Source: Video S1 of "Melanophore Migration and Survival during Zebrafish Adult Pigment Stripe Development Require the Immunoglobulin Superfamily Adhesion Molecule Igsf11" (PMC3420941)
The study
The authors examine how the adult pigment pattern of zebrafish forms during the larval-to-adult transformation, comparing wild-type fish with seurat, a mutant whose adult pigment pattern is altered. They follow the behaviour of melanophores (black pigment cells) in living fish and in culture.

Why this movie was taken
It is the wild-type reference for a matching movie of a homozygous seurat mutant sibling. Wild-type siblings in this series were heterozygous fish from a seurat/+ backcross. One larva was reared individually, briefly anaesthetised and imaged daily on a stereomicroscope; the animation covers about 2 weeks (the related figure covers 14–28 days post-fertilization). Single panel, colour images of the body, with no fluorescent marker: dark cells are melanophores, visible by their own melanin. Images were aligned and rescaled to compensate for growth, so apparent size does not show real growth. No clock or scale bar is visible in the frames supplied. The file has 85 frames, more than daily imaging would give; how they were produced is not stated, so the interval per frame is unknown.

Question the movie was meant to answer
How do the number, position, shape and persistence of individual melanophores, and their overall arrangement, change over this period in a wild-type fish?

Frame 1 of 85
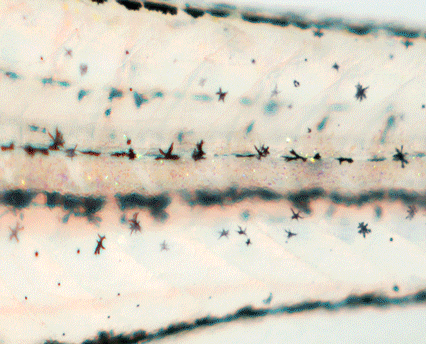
The flank of this young zebrafish is at the start of the larval-to-adult change, with the embryonic pigment pattern still dominant and adult melanophores apparently just beginning to appear. Early larval melanophores, which arise directly from embryonic neural crest, form lines along the dorsal and ventral margins, along the horizontal myoseptum at mid-flank, and in a heavy band just below it. That band is blurred, so its cells probably lie deep, near the axial vessels; the soft-edged cells above the myoseptum are probably also internal. Glinting specks between the myoseptum and the deep band are probably iridophores, which in other work occupy the first light interstripe and help position the stripes.

Sharply focused, star-shaped melanophores and tiny dark spots are scattered across the otherwise sparse flank, both dorsal and ventral to the midline. The paler or smaller ones are probably newly differentiating adult cells, though contracted melanosomes or debris could also look like this.

Adult melanophores are known to come largely from post-embryonic precursors associated with peripheral nerves, which reach the skin, melanize, then survive and adjust position to build stripes. Following individuals in this wild-type reference will test how far appearance, movement, shape change and loss each contribute; one frame cannot separate them.

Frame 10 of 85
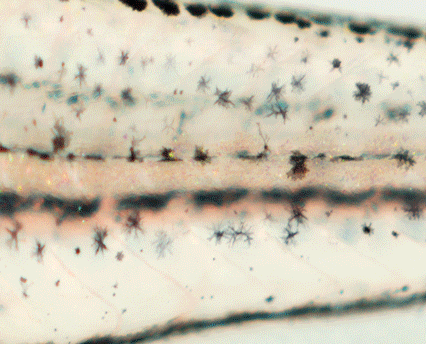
Adult melanophores are now differentiating across the flank, most densely between the dorsal margin and the myoseptum, where many pale, finely branched cells have appeared among darker ones that stay recognizable in nearly the same places. Net gain is therefore mainly local appearance of pigment. Unpigmented precursors probably reached these sites first, then made melanin in place. Below the deep band, cells mostly persist and extend more branches, and at least one dark dot has become a small star.

At the myoseptum, one melanophore that began astride the line has rounded up just above it and then stretched dorsally, the first sign of a cell leaving the larval lateral line. In other work, many early larval melanophores there move short distances to join the adult stripes (PMC4764569). Another sends a dark lobe ventrally into the light interstripe.

One melanophore below the band becomes compact, probably through melanosome aggregation or process retraction; death cannot be inferred. Gradual darkening is partly a dissolve between two daily images, so shades here say little about the rate of melanization. The embryonic lines persist, so adult cells are being added before the old pattern is dismantled.

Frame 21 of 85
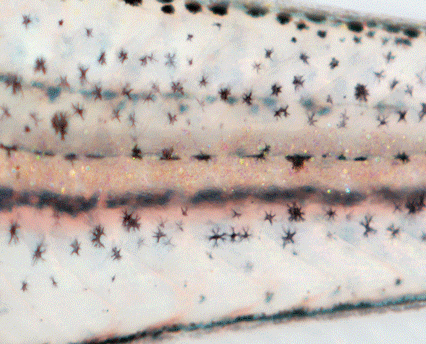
Adult melanophores are still accumulating by local differentiation, and the two future stripe regions are filling in. Many pale cells between the dorsal margin and myoseptum have darkened near their earlier positions, and new small stars appear among them and just below the deep band. Several compact cells below that band now have branches, so their earlier compactness was reversible or immature, not a sign of death.

The melanophore that had stretched away from the myoseptum now draws up its trailing, pigmented lower part and moves bodily dorsally. Its distance from the line roughly doubles, to about half the separation between myoseptum and deep band, so this is relocation out of the interstripe rather than loss of cover. Contact with interstripe iridophores, which act on melanophores at very short range in other work (PMC3667786), or signals from xanthophore-lineage cells (PMC4764569) could drive it; neither can be seen here.

Other myoseptal cells stay. One loses a long dorsal process, and the lobe that had spread ventrally shrinks, by retraction or melanosome aggregation. The embryonic lines largely persist.

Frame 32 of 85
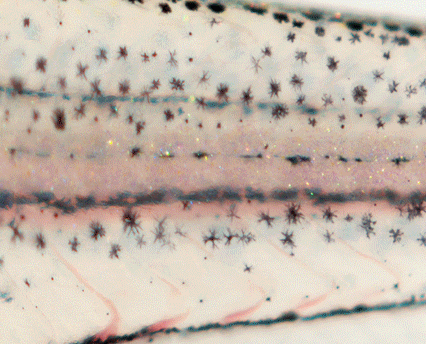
Stripe formation is continuing by maturation of cells already in place, with a few cells also moving toward the stripes. Just below the deep band, pale cells darken and extend branches, new small stars appear, and a joined row of three separates into clearer individuals. One melanophore farther ventral shifts visibly toward the band while its neighbours hold station. Above the myoseptum, an irregular cell or pair becomes one broad, many-branched outline, probably by spreading, though overlap of neighbours is possible. Faint specks along the interstripe's dorsal edge darken into compact dots, which may be newly melanizing cells.

The melanophore that left the myoseptum continues slowly dorsally. Behind it, above another myoseptal cell, a branched cell linked by thin strands becomes a separate body in the dorsal half of the interstripe, probably a second cell departing or one that melanized there.

At the myoseptum, one melanophore loses its ventral lobe and flattens along the line, and another's dorsal extension is left as a small separate fragment. A lone dark dot in the ventral interstripe disappears, by loss, fading or removal of debris. Several scattered dorsal and far-ventral stars shrink to dots, which is not evidence of death. The embryonic lines persist.

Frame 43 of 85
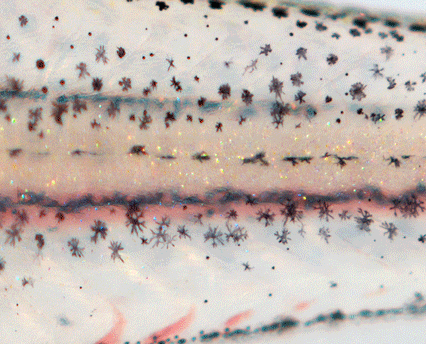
The melanophores are redistributing their melanin reversibly, against a slower background of cell addition. Many compact dots across the dorsal and far-ventral flank first open into pale stars, then most collapse back to dots near the same sites. Such a widespread, reversible change fits melanosomes dispersing and re-aggregating along microtubules, probably under hormonal or neural control affected by lighting or anaesthesia. Cells just below the deep band remain more spread, so the response is uneven. Even the ventral embryonic line ends up beaded as its cells compact. Pallor or a small dot alone therefore does not mark a new cell, and several myoseptal melanophores broaden again and send out branches, so part of the interstripe's clearing was melanin movement.

Melanophores still appear to be added, with more dots dorsally and more dark stars beneath the deep band, although cells previously too pale to see could contribute. Most recognizable cells keep their places, but the one that left the myoseptum now reaches the ventral side of the upper stripe. It stays browner than the adult cells around it, as early larval melanophores are in other work (PMC4764569), which supports an embryonic cell joining the adult stripe.

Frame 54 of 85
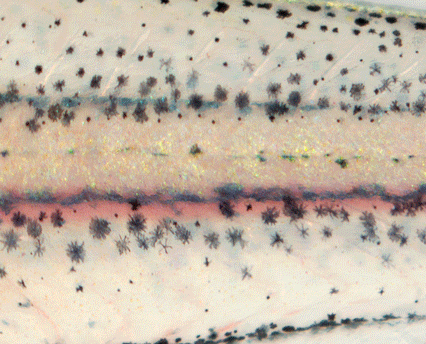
The light interstripe is becoming more distinct as its melanophores lose visible cover and the flanking stripes gain it. Along the myoseptum, several broad, branched melanophores shrink to thin streaks or specks, while two remain as compact bodies. Late in the interval, glints spread from scattered points into a dense field across the interstripe. The mutant sibling's interstripe flares in the same way at the matching point of its movie, so lighting in that session is a likely cause and a maturing iridophore layer cannot be inferred. The same reflection could mask the old melanophores; melanin aggregation or death is also possible.

In the stripes, many melanophores spread into fuller, rounder outlines, and a compact cell at the upper stripe becomes large and dark near its original site. At the interstripe's dorsal edge the opposite happens: small stars contract to dots. Additional dots and small stars occupy the dorsal flank, some probably newly melanized and others contracted or previously faint.

Most cells shift little from day to day, but one melanophore ventral to the lower stripe moves clearly toward the deep band and joins that stripe as a rounded cell, so some convergence adds to growth in place. The deep band and ventral line persist.

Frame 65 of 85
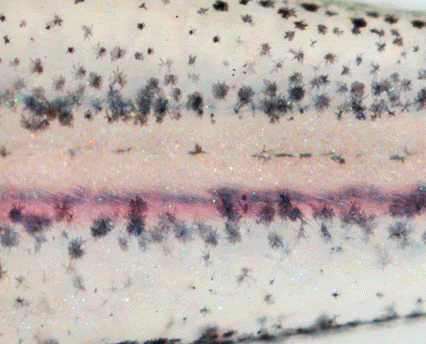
The adult stripes are consolidating as melanophores at their edges spread into neighbours. Along the interstripe's dorsal edge, several dots open into small branched cells and merge visually with larger overlapping melanophores. Several of these dots had been small stars before contracting, so re-dispersal of melanosomes explains much of the opening, as it does for the dorsal dots that also become pale stars; it does not prove that new cells are maturing. One compact cell beside a large, dark melanophore swells and meets it: a neighbour that was already there, so no division is needed. Some edge cells also edge dorsally, away from the interstripe.

Beneath the deep band, melanophores broaden toward it, and one compact cell grows into a tall, branched outline. The band itself becomes thinner and more fibrous in places, perhaps through embryonic-cell loss, thickening tissue above or focus.

Just dorsal to the upper stripe, two melanophores present through the preceding interval fade while four small dark specks appear between their sites. This could be cell fragmentation and death.

The interstripe stays clear of new melanophores even as its glints fade, so reflectivity was a poor measure of iridophore number. Its myoseptal streaks remain, some more visible than before, so those cells were probably contracted or masked.

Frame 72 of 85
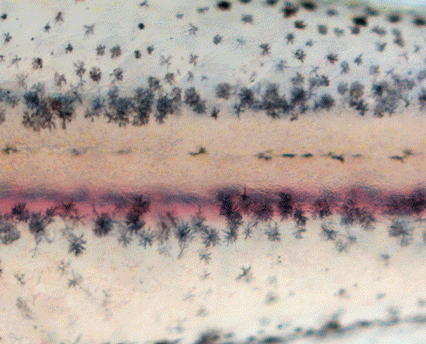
The melanophores are sharpening the stripes mainly by changing shape and spreading melanin where they already sit. In the upper stripe, neighbours overlap into a more continuous band. A compact dot at its interstripe edge opens into a small star, and the compact cell touching a large, dark melanophore opens into a branched lobe, an existing neighbour dispersing its melanin rather than a new process.

Beneath the deep band, pale cells darken and blunt outlines resolve into radiating arms, while a joined pair becomes distinguishable as two cells. A dot within the band also becomes branched. Many dorsal dots open too, so melanosome dispersal is the simplest common cause.

The four specks above the upper stripe disappear, and the two melanophores that had stood beside them do not return. Fragmentation followed by clearance of melanin debris fits best, making this the clearest candidate for melanophore death so far, although specks lying on the skin and two cells fading independently would look similar.

Otherwise, most recognizable cells persist with little displacement. The myoseptal streaks also remain, and the interstripe gains no obvious new melanophores even as glints vanish flank-wide, again pointing to lighting rather than iridophore loss.

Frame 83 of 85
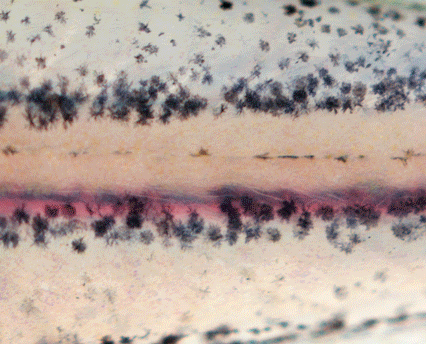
The melanophores continue to consolidate the two stripes, while those outside them become less conspicuous ventrally. In the upper stripe, cells darken and overlap more tightly, and further cells fill its dorsal fringe, probably by maturation with some new melanization; gaps still interrupt it. Below the deep band, several star-shaped melanophores lose their distinct arms and become rounded but stay near their sites, consistent with melanin redistribution or process retraction. At the band's ventral edge, one diffuse patch gives way to two compact outlines, perhaps overlapping cells resolving or a newly melanized neighbour; no division is visible.

Between the lower stripe and ventral line, melanophores are disappearing. Two stars are replaced by three small dark specks, which then fade, and another dark star rounds up and then fades almost in place. Fragmentation and death could explain this, and other work describes loss of many embryonic melanophores at this stage (PMC3098192), but masking by a thickening, more reflective body wall is also possible.

At the interstripe's dorsal edge, the small star spreads into a ragged outline and shifts slightly away from the interstripe; its pale second outline is the previous day's image still dissolving. The thin myoseptal melanophores persist, and the interstripe gains no obvious new ones.

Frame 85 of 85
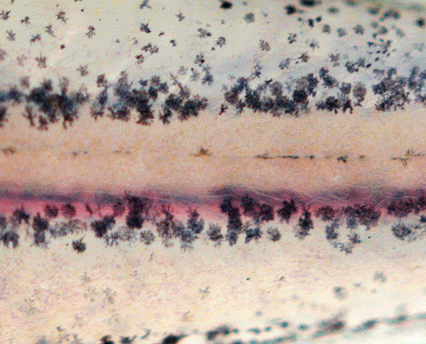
The pattern is nearly stable over this last step, with melanophores holding their sites. Arms and borders become crisper in both stripes because the dissolve from the previous day's image is ending, so this is not new branching. The small star at the interstripe's dorsal edge is dark and clearly branched, now close to the upper stripe. Below the lower stripe, the last trace of a pale patch goes and leaves only a compact dot, which could be melanosome aggregation or the melanin residue of a dying cell. In the posterior dorsal flank a spray of small dark fragments becomes sharp; contracted cells, debris of a dying cell or particles on the skin cannot be told apart.

The flank ends with two melanophore stripes, the upper one still gapped, flanking an interstripe that retains thin myoseptal melanophores. Scattered dorsal cells and the ventral embryonic line also persist. Across the movie, this wild-type reference favours local appearance, maturation and retention of melanophores, joined by slow convergence: one myoseptal cell crossed more than half the distance from myoseptum to deep band to enter the upper stripe, and a ventral cell moved about as far into the lower one. A few losses look likely but are not proven, and migration of unpigmented precursors could not be seen.

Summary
Adult melanophores, known to come largely from nerve-associated post-embryonic precursors (PMC3098192), build stripes over a persisting embryonic pattern. The file holds 15 distinct images joined by dissolves, one every six frames, which fits one per day for 14–28 days post-fertilization; intermediate shades are not biology.

At frame 1 the embryonic lines dominate and only scattered star-shaped cells occupy the flank. By frame 21 many more melanophores have become visible on both sides of the future interstripe, mostly in place. Meanwhile, a melanophore leaves the myoseptum (frames 7–19) and joins the upper stripe by about frame 43. Around frames 32–54 many cells reversibly contract and spread, probably by moving melanosomes, while additions continue. By frame 54 melanophores concentrate beside a clear interstripe. By frame 72 stripe cells are larger and overlap. At frame 85 two stripes are established, the upper still gapped.

In other work, iridophores and xanthophore-lineage cells help set these boundaries (PMC3667786, PMC4764569). Here glints vary with the imaging session, and flare in the mutant sibling too, so their role is untested. Scattered dorsal cells and the ventral line remain, and ventral stars fade.

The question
Largely answered for visible cells. An approximate count of separable surface cells away from the embryonic lines rises at least threefold by frame 61; overlap then defeats counting. Arrangement changes from embryonic lines plus scattered cells to two stripes (frames 1, 54, 85). Shapes change reversibly: stars at frame 49 are dots at 55 and branched again by 73. Most cells move only a few percent of the myoseptum-to-deep-band distance per day, but the myoseptal cell and one ventral cell each cover roughly 60% of it toward a stripe, and others shift less. Persistence predominates; probable losses are two dorsal cells (frames 61–73) and several ventral ones (frames 73–85), with specks nearby but death unproven. Precursor migration is invisible. The matching mutant movie shows mostly dot-like, scattered cells, fewer below the deep band and no comparable stripes, but one fish of each kind cannot separate migration from survival.

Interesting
1. A brownish melanophore leaves the myoseptum and enters the upper stripe while its neighbours on the line stay (frames 1–43). Early larval cells do this in other work (PMC4764569). I am fairly sure of the track from daily images; why this cell moves and others remain is a guess, perhaps depth or local signals. Test: photoconvert single myoseptal melanophores, record depth by confocal microscopy with iridophore and xanthophore reporters, and block Notch signalling.

2. At frame 54 many dorsal melanophores are dots while stripe cells stay spread. Maturity, innervation or neighbours might tune melanosome dispersal. I am moderately sure of the regional difference, less of its cause. Test: apply epinephrine and melanocyte-stimulating hormone under fixed light and measure each region's response.

3. The upper stripe assembles over the blurred, probably internal melanophore line above the myoseptum (frames 1, 21, 54). A shared tissue cue, such as a nerve or vessel route, might guide both. The overlap is clear, but a causal link is speculative. Test: ablate the internal cells, and separately image nerves and vessels alongside labelled precursors.

